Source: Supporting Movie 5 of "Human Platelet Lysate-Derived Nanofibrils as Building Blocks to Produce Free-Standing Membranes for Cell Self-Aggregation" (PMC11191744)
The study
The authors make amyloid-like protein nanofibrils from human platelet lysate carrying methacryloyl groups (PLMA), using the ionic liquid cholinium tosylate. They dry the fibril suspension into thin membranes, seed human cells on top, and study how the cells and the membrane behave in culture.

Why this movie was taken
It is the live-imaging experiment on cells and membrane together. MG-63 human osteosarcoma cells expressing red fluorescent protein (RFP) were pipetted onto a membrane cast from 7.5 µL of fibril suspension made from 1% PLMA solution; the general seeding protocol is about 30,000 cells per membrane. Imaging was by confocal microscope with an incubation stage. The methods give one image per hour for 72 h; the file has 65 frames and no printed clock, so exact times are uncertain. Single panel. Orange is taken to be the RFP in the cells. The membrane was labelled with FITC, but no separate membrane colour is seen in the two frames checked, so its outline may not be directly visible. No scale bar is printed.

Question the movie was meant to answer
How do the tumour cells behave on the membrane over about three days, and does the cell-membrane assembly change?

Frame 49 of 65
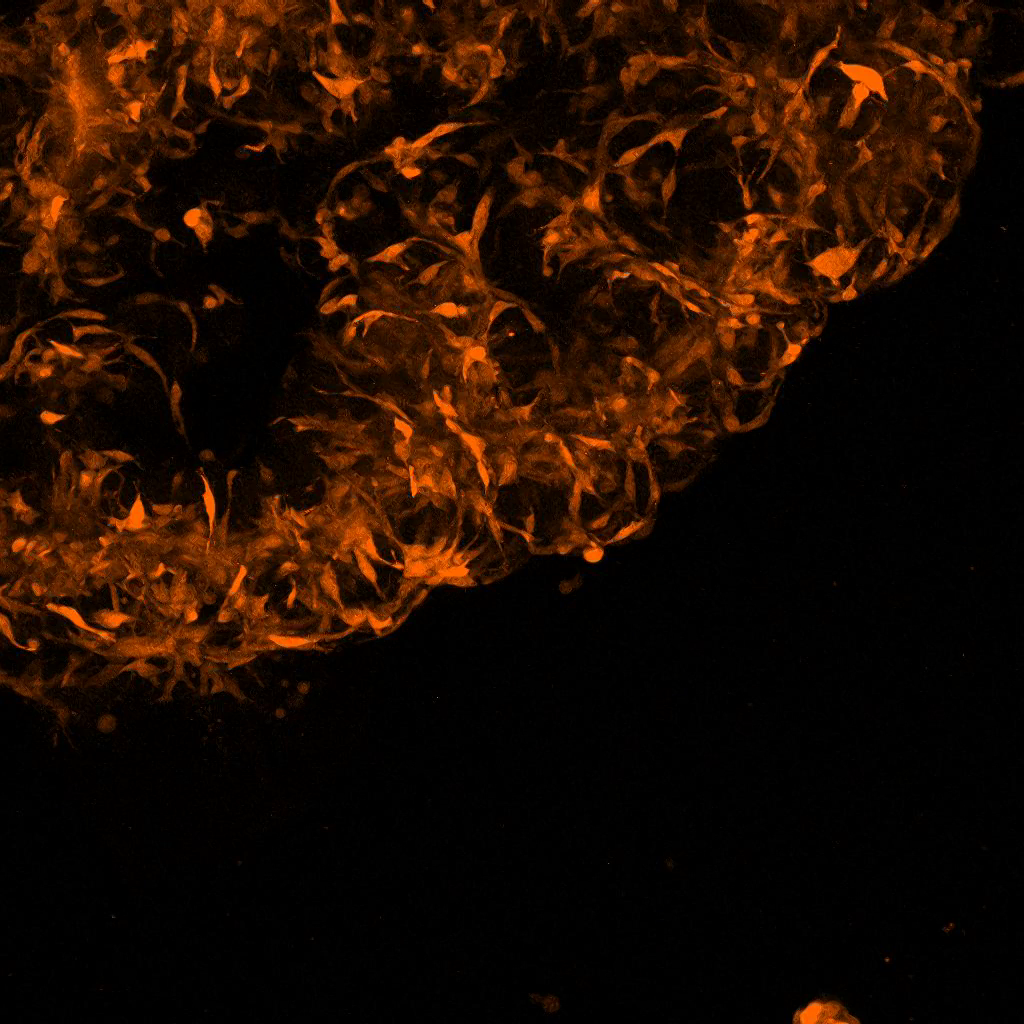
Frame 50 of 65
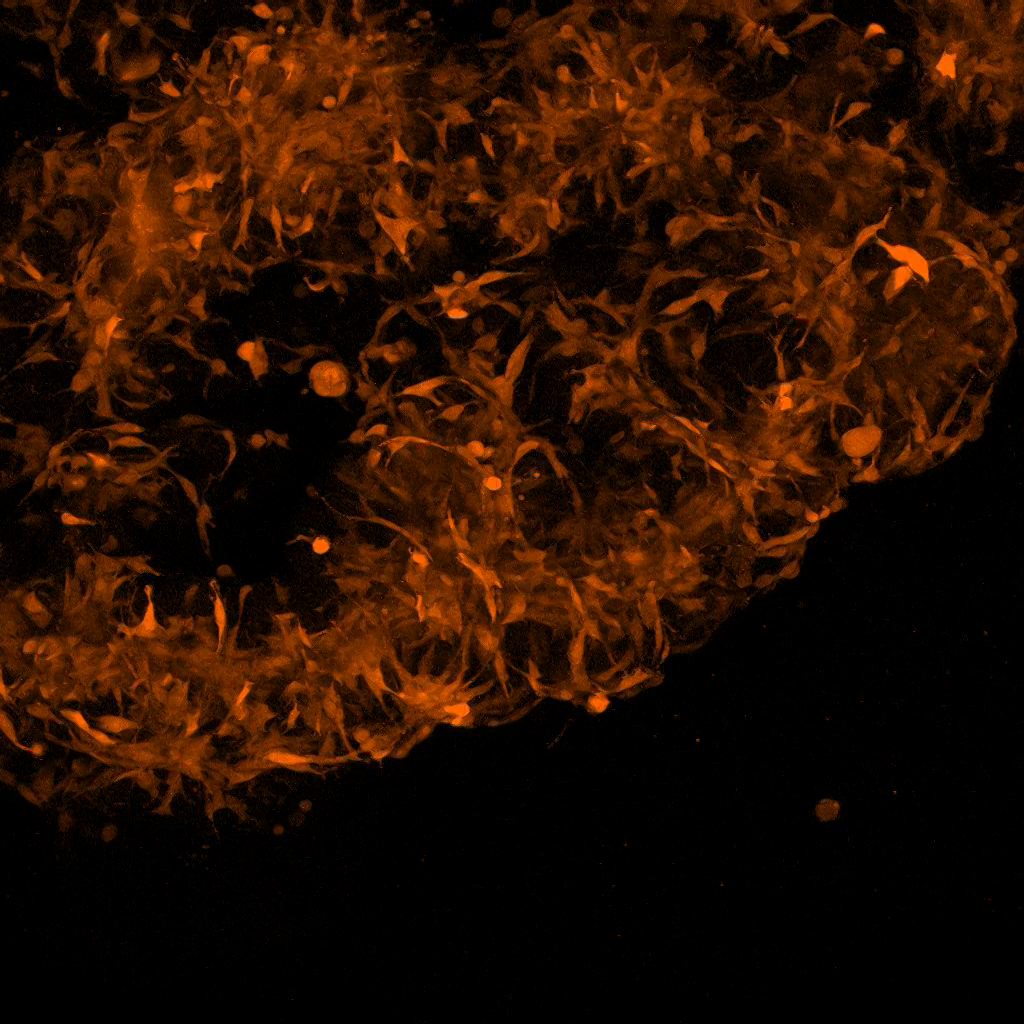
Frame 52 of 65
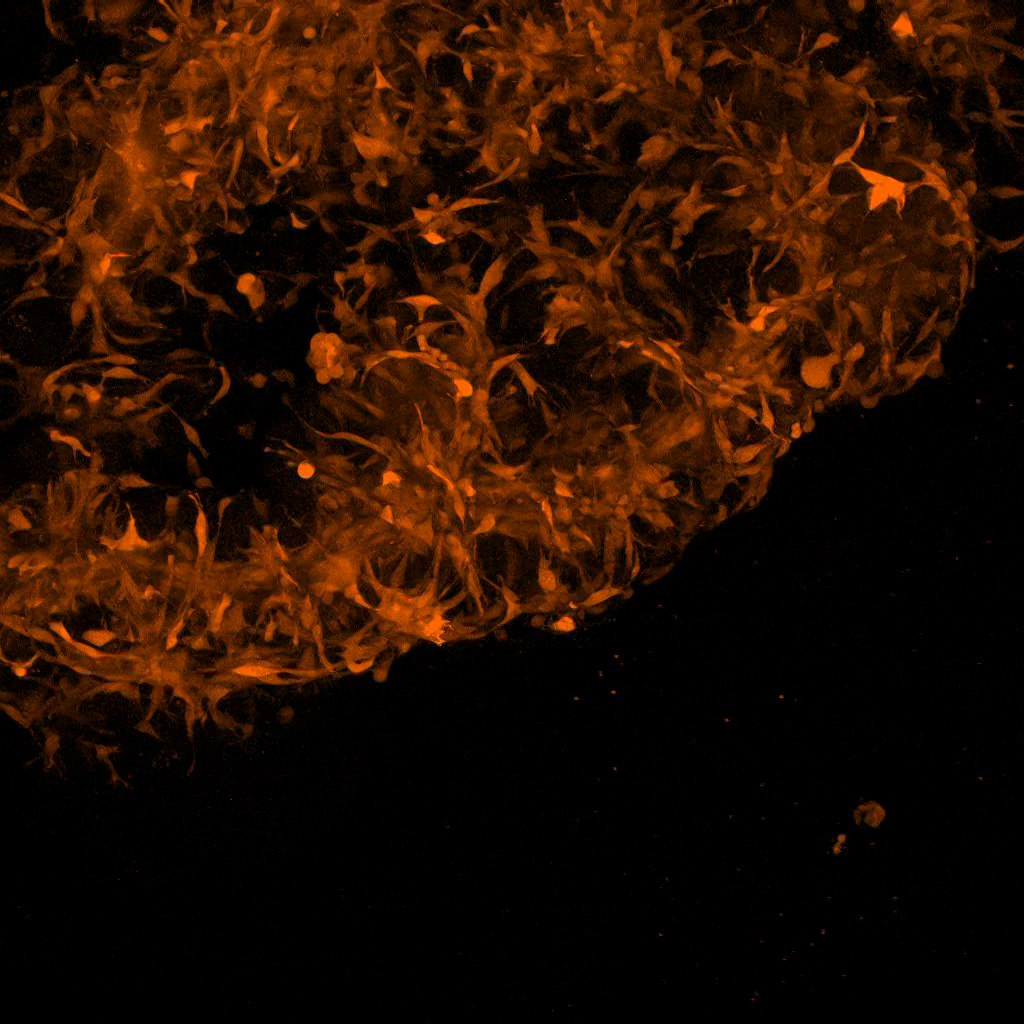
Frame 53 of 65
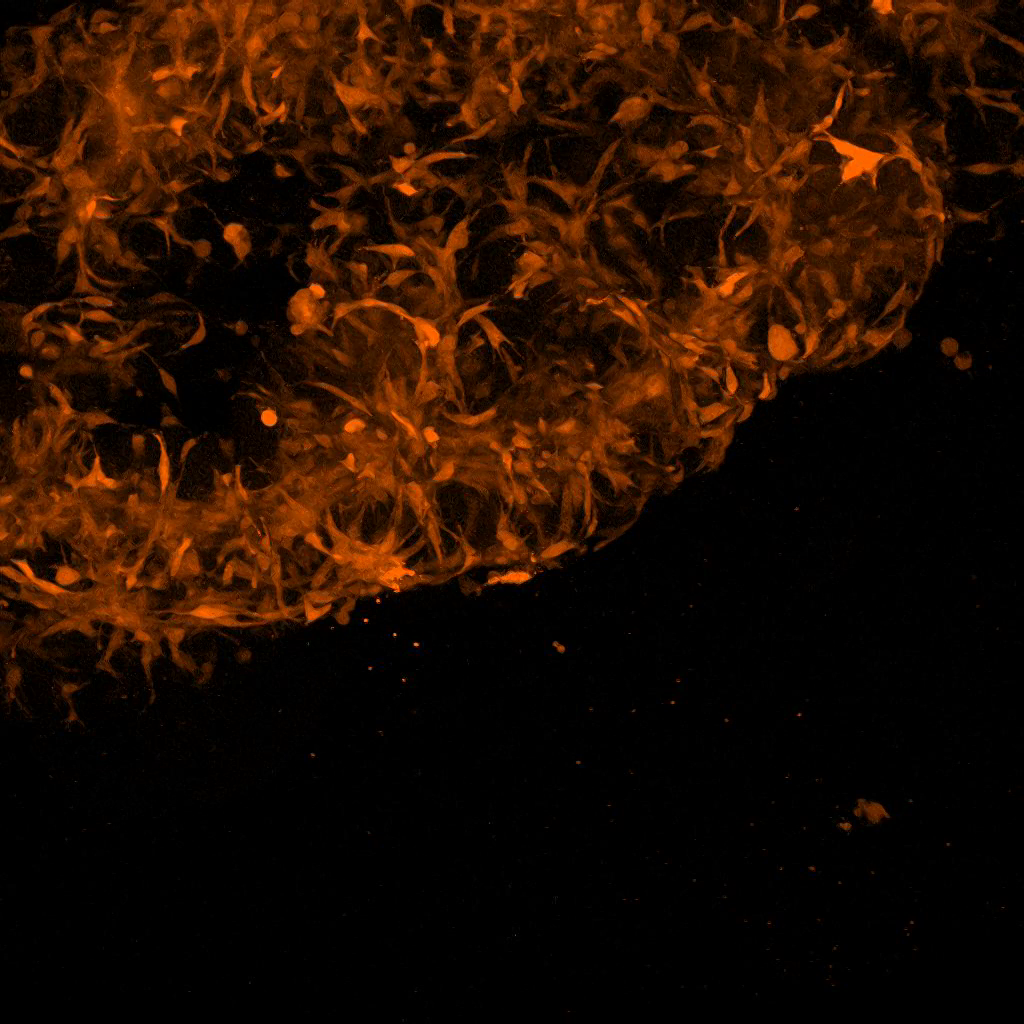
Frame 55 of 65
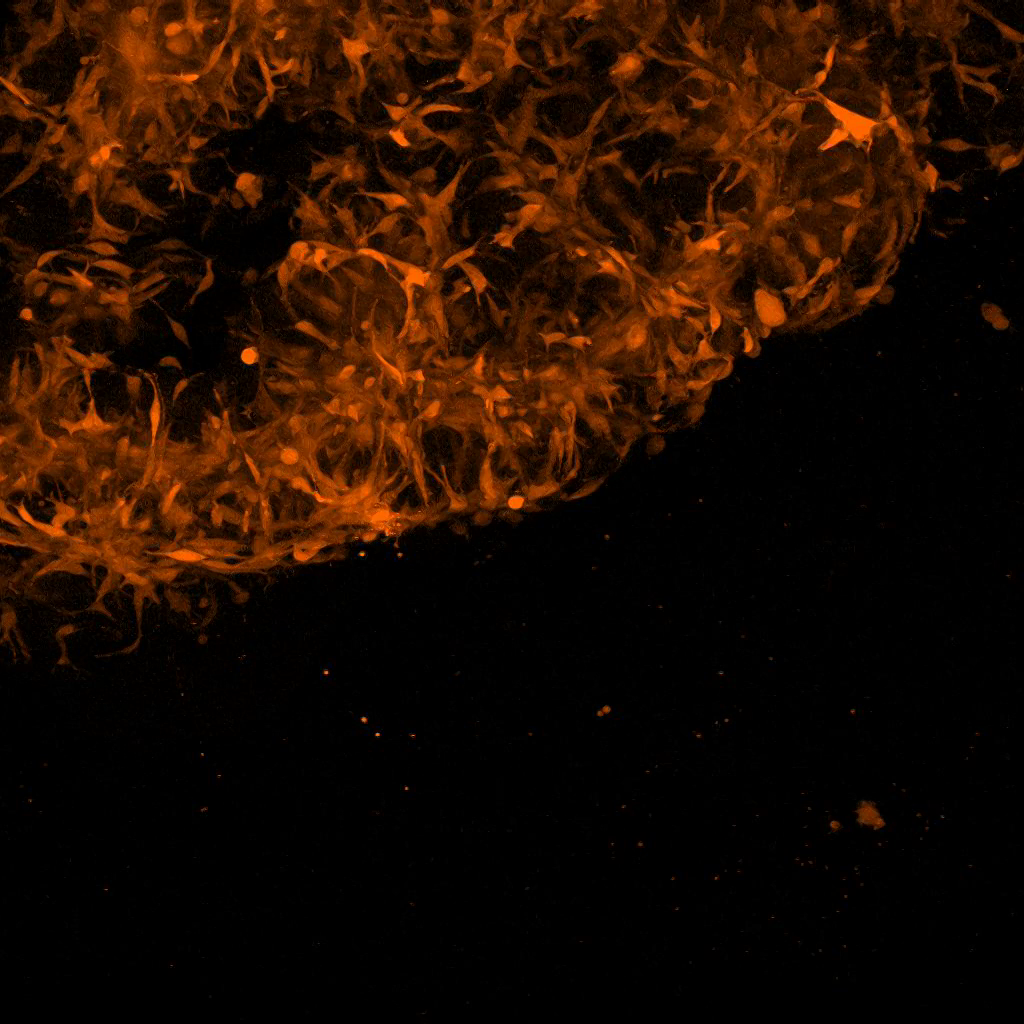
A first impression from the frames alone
The gap gains cells mainly at changes of recording run, so it may be a depression out of focus rather than a cell-poor area. Seen: within runs (42-49, 50-57) the gap stays dark and narrows gradually, but new cell bodies show in and beside it at 49-50, and at 57-58 it is suddenly crossed by many spread cells while overall brightness also changes. Inference: spread cells could hardly migrate in and flatten in one step, so a change of focal depth probably reveals cells already lining a fold or basin. If so, the strong late shortening across the gap would partly be walls tilting or closing in depth, not in-plane strain.

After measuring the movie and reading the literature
Sudden gap filling comes from re-aimed field
A dark gap in a cell-covered membrane seems to fill with cells in one step, but lining up the frames shows no detectable new cells at that step: the microscope field was moved and the black level raised, while the gap itself closes gradually as the membrane folds.

Osteosarcoma cells pull a thin protein membrane into folds. The first reader saw a dark gap gain cells mainly when recording restarted, and proposed that a change of focal depth revealed cells already lining a basin. The test that would settle this, the stage depth or the image stacks, is not available, so what follows rests on one projected colour and one gap.

The restarts are real: field or brightness steps every eight frames. The strongest step, 57-58, shows no detectable arrival or unveiling of cells. Seven of seven pieces of tissue move together by about 286 pixels, and aligned frames show largely the same cells round a similar gap. No new object is found at any of three thresholds, while cells implanted at half the tissue brightness are found 58 times in 60. Cells at about an eighth of that brightness would be missed. The field was re-aimed, and the black level rose even in empty medium.

Some measurements go the other way. The gap loses more dark area at 57-58 than in the frames before, and haze rises more near its margins than near the outer edge. Far from bright tissue, the few remaining gap pixels rise no more than empty ground. Stray light, a changed optical section or very dim deep cells remain possible sources.

At 49-50 two clear bodies do appear, but rounded and at the rim. Counted with alignment, three joins give 1, 2 and 0 new objects, and twelve ordinary pairs give nine. A cruder count did favour this join, 5 against 0-1. So 'mainly at joins' is not borne out for the three joins counted; four were not.

Closure is gradual along one axis: the left and right walls approach from 298 to 203 pixels over frames 42-65 without a jump at joins. Along the other axis, shortening is larger at the joins than in most ordinary pairs, about what a missed hourly frame would add. That timing is inferred.

Is the gap a hollow? In Fig 4B the labelled membrane is dim there at 48 h, and largely closed by folded lobes at 72 h; the day-3 overview keeps a small hole dark in both colours. Depth is plausible but unmeasured. The authors already report folding and cells stretched between folds and internal voids; cell origami is the opened precedent.

What remains is a caution: align frames across runs and correct black level before reading cell density or strain from this movie.

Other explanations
1. Focus or depth change reveals spread cells already lining the basin (first reader). For: extra margin haze, dark-area loss, changed brightness, dim FITC floor. Against: 0 new objects at 57-58; gap sharpness 0.258 before and 0.259 after. It needs cells dimmer than about 12-25% of tissue, which the test misses. About 8% for 57-58, about 30% for the two bodies at 49-50.
2. Real fast migration and spreading within one interval. Against: 0 new objects at 57-58. About 2%.
3. Extra shortening at joins is walls tilting in depth. For: cross-axis shortening exceeds both neighbours at 57-58 and is the largest or joint largest at 49-50. Against: left-right distance has no jump, and a missed hourly frame would add about this much (8 runs in 72 h is 9 h per run of 8 frames; inferred, no clock). Exposed by the joins: about 10%. Tilt adding to closure in general: about 50%, untested.
4. The gap is only cell-poor flat membrane. For: few cells. Against: FITC falls there too. About 20%.

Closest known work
Nearest: PMC11191744 (opened), the same movie: cell-driven folding, cells stretched between folds, voids. Left over here: only the caution that fields and settings change between runs, plus a gap-closure curve from one gap.
PMC3521028, Cell Origami (opened, passages): cell traction folds microplates; same driving idea, different plates and no gap closure.
PMC6710780 (not opened, abstract only): model of cell origami.
PMC11355451 (not opened, abstract only): stage relocation in time-lapse misaligns regions of interest; same class of artefact.

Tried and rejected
Whole-image correlation mixes field overlap and deformation, so tiles were used. Dense optical flow can warp away new bodies (it removed the round body of frame 50). One script gave no output, rerun as a check. A chained top-band tracker gave a 53 px step at 49-50 with lowest match 0.64; fresh tiles gave a smaller jump. The first implant test used one object per pair; replaced by 20 per brightness. Searches for the join artefact gave only general drift and focus tools. Movie si_005 has no cells.

